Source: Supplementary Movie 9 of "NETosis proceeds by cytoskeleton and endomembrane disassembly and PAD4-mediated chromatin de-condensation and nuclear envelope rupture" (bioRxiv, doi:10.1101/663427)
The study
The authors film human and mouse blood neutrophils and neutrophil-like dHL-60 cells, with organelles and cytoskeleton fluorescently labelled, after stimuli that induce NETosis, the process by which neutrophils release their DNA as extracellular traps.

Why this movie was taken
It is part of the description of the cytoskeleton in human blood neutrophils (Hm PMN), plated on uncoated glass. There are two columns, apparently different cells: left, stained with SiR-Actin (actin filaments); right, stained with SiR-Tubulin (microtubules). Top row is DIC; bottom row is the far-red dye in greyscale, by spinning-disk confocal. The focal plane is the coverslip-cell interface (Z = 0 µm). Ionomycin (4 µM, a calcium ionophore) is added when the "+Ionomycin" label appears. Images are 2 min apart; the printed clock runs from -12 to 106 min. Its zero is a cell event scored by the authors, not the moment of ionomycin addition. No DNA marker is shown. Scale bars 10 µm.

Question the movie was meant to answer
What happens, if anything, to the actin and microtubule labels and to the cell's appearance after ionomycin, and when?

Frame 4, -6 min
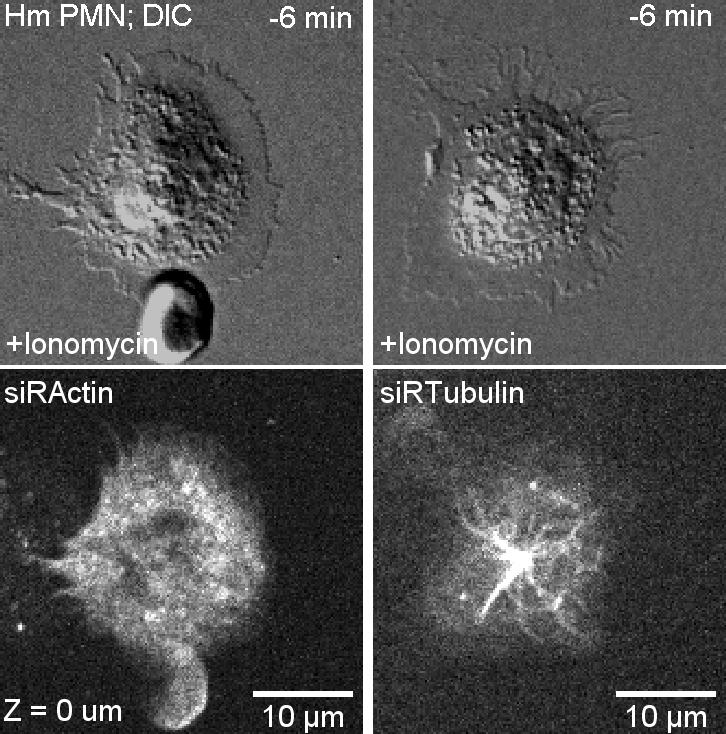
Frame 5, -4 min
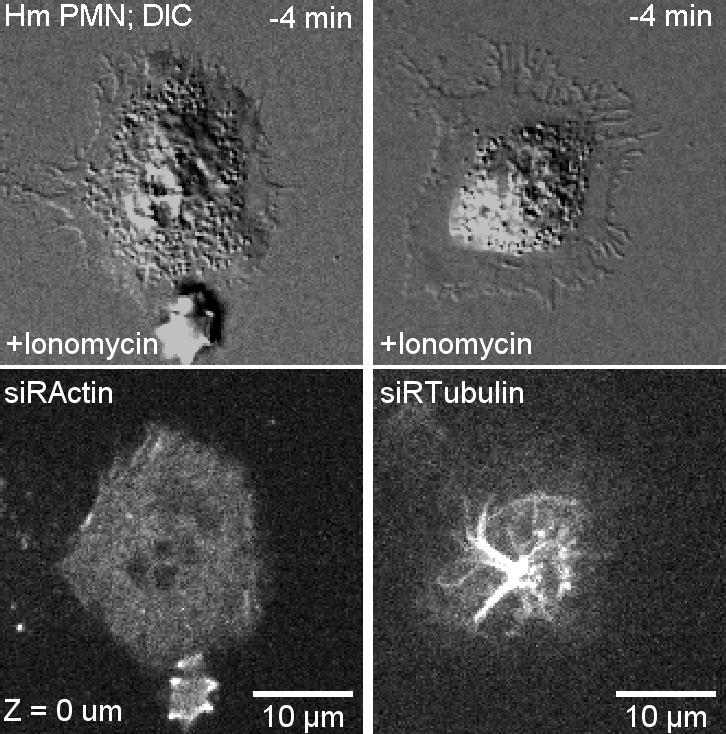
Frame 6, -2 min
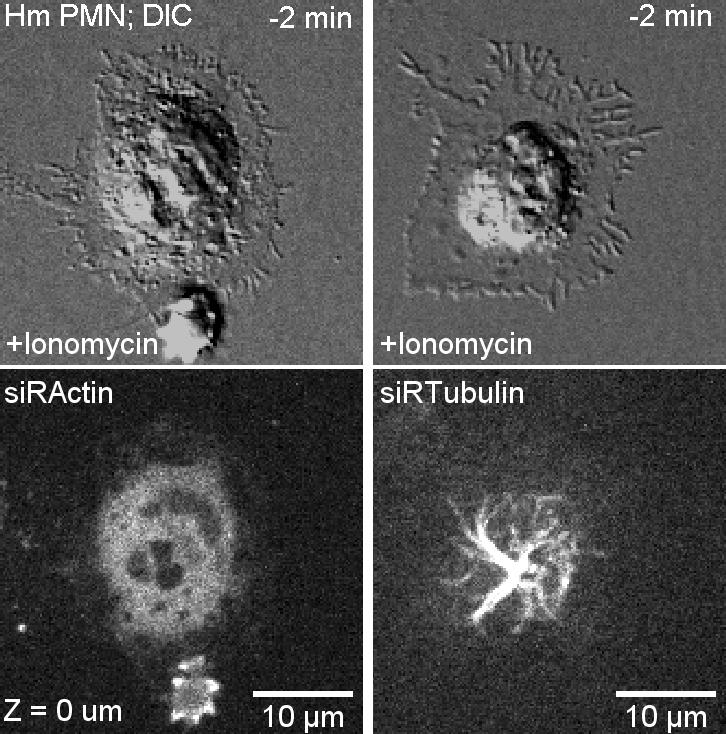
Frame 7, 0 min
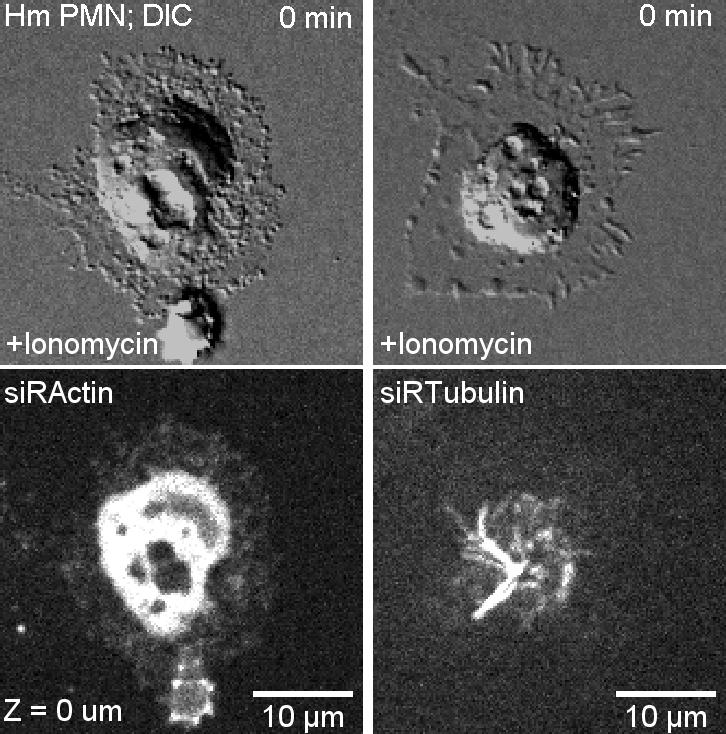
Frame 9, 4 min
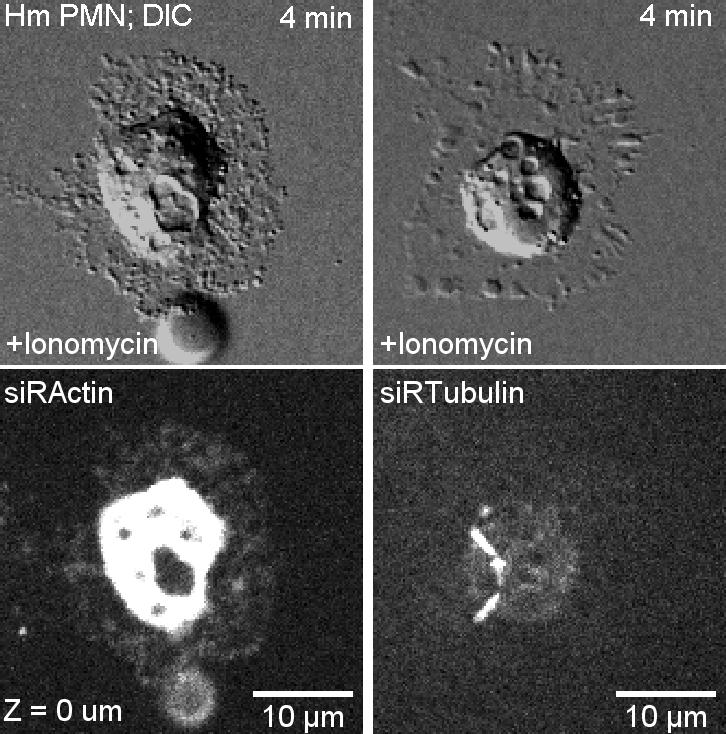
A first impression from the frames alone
SiR-Actin dims, then surges to saturation after visible filaments are gone, with no matching SiR-Tubulin surge. Seen: clusters become haze by -4 min, signal rises slightly at -2 min, then almost saturates at 0 min, the frame in which the margin is fully beaded. No filaments, clusters or rim reappear. SiR-Tubulin, which carries the same fluorophore, only falls over the same period. Established: both probes are fluorogenic and brighten on binding their targets. Inference: simple entry or trapping of free SiR dye should have raised the tubulin haze too. The asymmetry therefore hints that the surge needs an actin-specific binding state, such as many short filaments or newly exposed sites, perhaps together with more dye entry. The two dyes are in different cells, and microtubule polymer was disappearing, so this is suggestive only.

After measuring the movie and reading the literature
Actin dye fades, then flares, in stimulated neutrophils
In 3 of 3 ionomycin-treated neutrophils shown with a fluorescent actin dye, the dye faded as actin structures vanished and then brightened in the cytosol as the cell shed vesicles; why it brightens is untested.

What is missing comes first: no movie opened carries two actin labels in one cell, an untargeted SiR dye or an unsaturated z-stack, so the cause of what follows is untested.

Neutrophils about to release DNA take their actin network apart. In this human cell, after ionomycin, bright actin clusters dissolve and the summed ventral signal falls by about 40%. Four minutes later, as the margin breaks into vesicles, the cytosol flares until the display clips.

The first brightening, between -4 and -2 min, is only compaction: the outline shrinks by a third and summed signal does not rise. The second differs. From -2 to +2 min the outline shrinks by 14%, yet summed signal rises at least 1.7-fold. A red cell in the panel and the background do not change, and a hole in the cell stays dark, so this is not gain, display or blur. Clipping prevents showing that the sum exceeds the resting value.

The pattern is visible in 3 of 3 ionomycin cells: this one, a mouse cell in Movie 10, and a PAD4-deficient mouse cell judged by eye in Figure S4F. The mouse measurement is weak: about 25% flicker, and its sum at 0 min is below that at -4. The LPS cell does not flare at shedding when measured; it brightens 10 min later. A comparable flare appears in 0 of 4 SiR-Tubulin cells, but those are different cells with a vanishing target.

Rebuilt filaments are unlikely: F-tractin falls and stays low in one dHL60 cell, and the authors' phalloidin stacks fall globally in shedding human neutrophils. Dye entry fits poorly, since dye was washed out and calcein enters about 20 min after shedding on average, although within 4 min in one LPS mouse cell. Geometry contributes and remains open: stimulated cells grow taller, and actin-mEmerald also gains local brightness on collapse, though not summed signal (partly clipped).

I favour, at about 40%, a change in probe state: the jasplakinolide-type dye sitting brightly on short filaments, oligomers or aggregates. The dye may create these itself; it condenses actin in HeLa cells, and its loading is limited by efflux in U-2 OS cells.

The paper prints the flare in Figures 3A, S4B and S4F but, in the passages read, describes only redistribution to diffuse fluorescence. The nearest paper opened is the authors' reply to Liu; what is left as new is that SiR-Actin rises where phalloidin falls. Searches were limited and the journal version was unavailable. The practical message is modest: in these ionomycin-treated cells, SiR-Actin intensity should not be read as amount of F-actin.

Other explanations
1. Geometry alone (about 25%): contraction and height gain (authors use 5 um stacks for controls, 8 um for stimulated cells) bring more cytosol into Z=0. For: explains -4 to -2 min; actin-mEmerald also looks brighter on collapse (bright half 175 to 233, clipped), and the mouse sum does not clearly exceed its earlier level. Against: in that dHL60 cell the sum falls (3.84M to 2.54M, clipped) as outline halves, while in the human cell SiR-Actin's sum rises with 14% outline loss. No z-stack; not excluded.
2. More free dye through lost efflux or a leaky membrane (about 20%). For: SiR-actin labelling is limited by verapamil-sensitive efflux in U-2 OS. Against: dye was washed out; calcein enters on average about 20 min after shedding and is excluded at 0 and 56 min in one mouse cell, though in an LPS mouse cell it enters by 4 min; the dark hole, if nucleus, should fill with small dye. Efflux failure plus actin binding is a live mixed case.
3. Non-specific SiR brightening (about 10%). Against: 0 of 4 SiR-Tubulin cells flare, but load may be too low to tell.
4. Gain, display or focus change (under 5% in the human cell). In the mouse movie flicker is real.
5. New F-actin burst as in calcium-mediated actin reset (about 5%): phalloidin and F-tractin speak against it.
The tubulin comparison is weak alone: different cells, vanishing target.

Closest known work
NEAREST, PMC7502743 (opened), same authors' reply to Liu: disassembly defined as the probe becoming homogeneous; phalloidin falls globally in shedding human neutrophils. Same system. Left as new: that SiR-Actin brightens at shedding, opposite to phalloidin; not its cause.
PMC12684325 (opened in passages): SiR-actin induces F-actin condensation and bright aggregates and is limited by efflux. Same probe behaviour in kind; other cells, hours, no ionophore.
PMC6138659 (opened in passages): SiR-actin in PMA-treated human neutrophils becomes more prominent in the first 30 min, then disappears by 90-180 min. Opposite order, different stimulus.
PMC5140269 (abstract only): calcium influx disassembles cortical actin while INF2 builds actin at the ER, reversing in minutes. Similar cortex-down, interior-up pattern; here the interior signal lasts about an hour and phalloidin does not support new filaments.
PMC4471680 (abstract only): elastase degrades F-actin in NETosis; no probe flare mentioned.

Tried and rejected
Exposure/display change in the human cell: rejected by red cell and background. Out-of-focus haze: rejected by the flat dark hole. Compaction: accepted for -4 to -2 min; insufficient for -2 to +2 in the human cell, not excluded in the mouse cell. Neighbouring cell as illumination control in Movie 10: unusable, it moves into view before 0 min. Texture measure for clumping: uninformative because of clipping and patch edges. Crescent-hole tracking: window includes cell exterior after contraction, not used. ER-Tracker (Movie 5) and SiR-DNA (Movie 1) viewed only: no comparable jump seen, not measured. Diffuse vimentin-mEmerald appears around shedding, not measured. Exact unclipped size: not recoverable.

